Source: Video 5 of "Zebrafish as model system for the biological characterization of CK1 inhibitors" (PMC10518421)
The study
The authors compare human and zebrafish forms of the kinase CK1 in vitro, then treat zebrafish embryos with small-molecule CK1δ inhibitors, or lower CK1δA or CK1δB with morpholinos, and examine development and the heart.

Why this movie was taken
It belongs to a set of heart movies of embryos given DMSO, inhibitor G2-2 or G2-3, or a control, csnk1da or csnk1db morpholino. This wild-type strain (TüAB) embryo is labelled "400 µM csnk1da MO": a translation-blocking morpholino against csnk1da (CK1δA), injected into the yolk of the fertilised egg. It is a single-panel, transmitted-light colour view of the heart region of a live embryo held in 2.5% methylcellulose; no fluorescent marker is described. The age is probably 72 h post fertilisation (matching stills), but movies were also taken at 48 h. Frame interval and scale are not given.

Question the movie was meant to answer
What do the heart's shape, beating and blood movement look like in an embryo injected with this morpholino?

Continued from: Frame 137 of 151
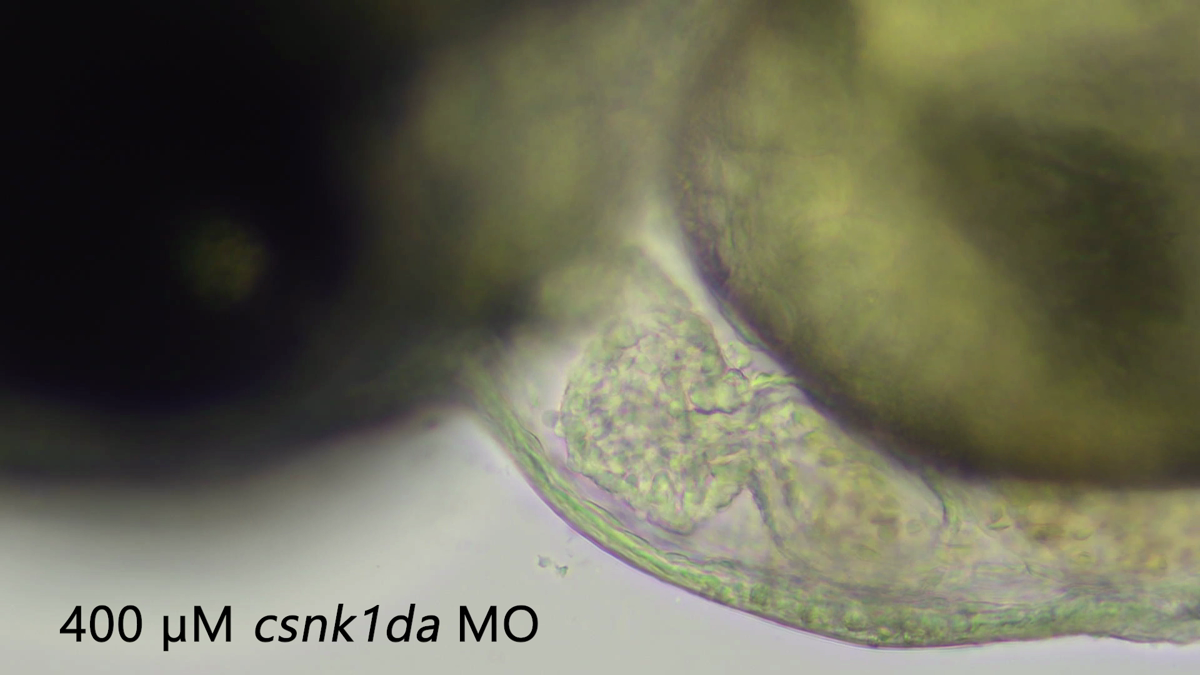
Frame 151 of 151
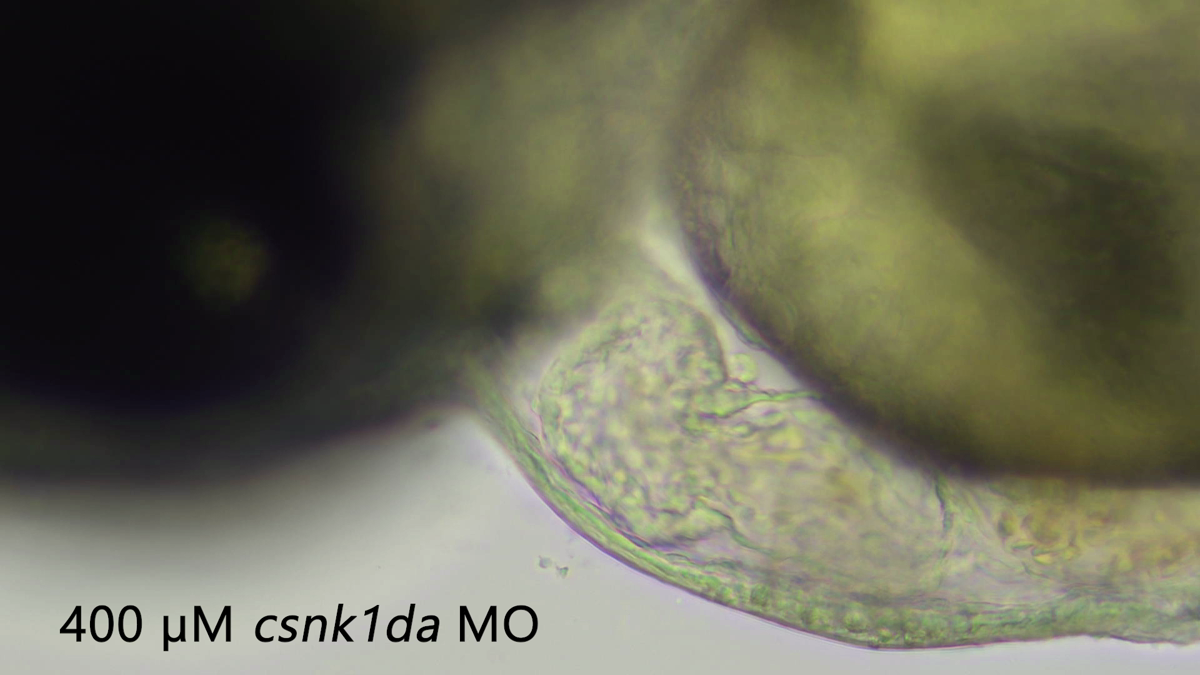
The movie ends as a new atrial contraction begins: blurred erythrocytes streak toward the canal, whose walls have spread apart, and the ventricle widens toward the pericardium before clear blood shows in its lumen. The same state occurred ten frames earlier, so the rhythm holds to the end, after roughly fifteen cycles at that spacing. In between, the ventricle filled, emptied and stayed compact until it began to widen again.

The chambers trade volume inside an almost still pericardial outline. The fluid-filled wedge between them shrinks as the canal opens and the ventricle fills, then reopens as the canal end of the atrium collapses, while the ventricle is still nearly full. Pericardial fluid probably shifts around the heart, letting the chambers change shape freely.

This csnk1da morphant therefore keeps two chambers, ordered contraction and forward blood transfer, with no visible decline. Residual CK1δA or compensation by CK1δB could explain that, since knockdown is not measured here. Beside the control-morpholino embryo, the heart is strung out more nearly end to end and carries fewer erythrocytes, without an obviously wider pericardial space. Reduced looping or delayed development could explain the shape, but one embryo in a slightly different pose cannot prove either. Rate and subtle pumping defects remain unjudged without timing.

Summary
The embryonic heart works as two pumps in series. The thin-walled atrium collects venous blood from over the yolk, then contracts and loads the relaxed ventricle through the atrioventricular canal. After a delay, the ventricle contracts and empties, most likely into the outflow tract, which is not clearly visible. Pacemaker firing and calcium-triggered actomyosin shortening probably drive this order.

At frame 1 the ventricle is compact and the atrium holds erythrocytes. By frame 6 the atrium has transferred most of them, and at frame 8 the ventricle is full, its canal drawn narrow. By frame 11 the ventricle has emptied and the atrium is refilling, as the blood column over the yolk surges toward it. That column stalls and slips back slightly at each atrial contraction. The ventricle fills fifteen times, near frames 7 to 142, evenly spaced at about 9.7 frames, so no beat was dropped. The ventricle is emptied at frames 33 and 108, late in atrial loading at 33 and just after ejection at 108; frame 151 catches the next atrial contraction. Contracted ventricular size and the pericardial space stay essentially unchanged, so pumping does not visibly decline.

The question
The movie answers this partly. This csnk1da morphant has a distinct atrium and ventricle joined by a canal (frames 1, 8). It beats regularly, atrium first, throughout. Blood moves forward into the ventricle (frames 6, 8), which then loses nearly all visible erythrocytes (frame 11). Severe failure of contraction or filling is therefore absent here.

Against the control-morpholino movie, the shape differs: the control's ventricle overlaps its atrium and is densely filled with blood, whereas here the chambers lie nearly end to end and hold fewer erythrocytes. In wild-type zebrafish rightward looping is complete by 48 h (PMC8354640), so reduced looping is possible, but delayed development or a different tilt could look the same. The pericardial space is not obviously wider than the control's, so gross oedema is unlikely. Each cycle takes about 9.7 frames here and 10.4 in the control, so the beat is not slowed if both were filmed at the same frame rate, which is not stated. Stroke volume is not measured, and one embryo with unmeasured knockdown cannot show that CK1δA is dispensable.

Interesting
Atrial contraction appears to supply most ventricular filling: the ventricular wall eases out only a little while the atrium loads, then the chamber fills within about two frames. I am fairly confident. Slow ventricular relaxation could explain it, although early suction filling is described in other zebrafish embryos (PMC2773122) and cell-free plasma would be invisible here. High-speed imaging with flow tracking, in controls and after optogenetic silencing of the atrium, would test this.

The canal narrows before most ejection (frame 8), after a brief pause in blood movement, suggesting that its muscle and endocardial lining limit backflow before mature valves exist. I am moderately confident about the narrowing but less so about the seal. The venous surge during ejection can explain most of the atrial refill, yet a few erythrocytes reappear beside the canal, and reversing flow there is common at these stages (PMC2773122). Tracking single erythrocytes in a gata1 reporter, with labelled endocardium, would separate leak from venous return.

Rounded cells sit by the canal on the yolk side and swing with each beat (frames 1, 33, 108), and one or two small round cells ride on the outer face of the ventricle (frames 1, 137). They could be proepicardial cells, which cluster and bridge to the heart near this junction by 72 h (PMC4048602), but folded canal wall is possible; my confidence is low. A tcf21 or wt1 reporter, followed over a day in morphants and controls, would identify them.

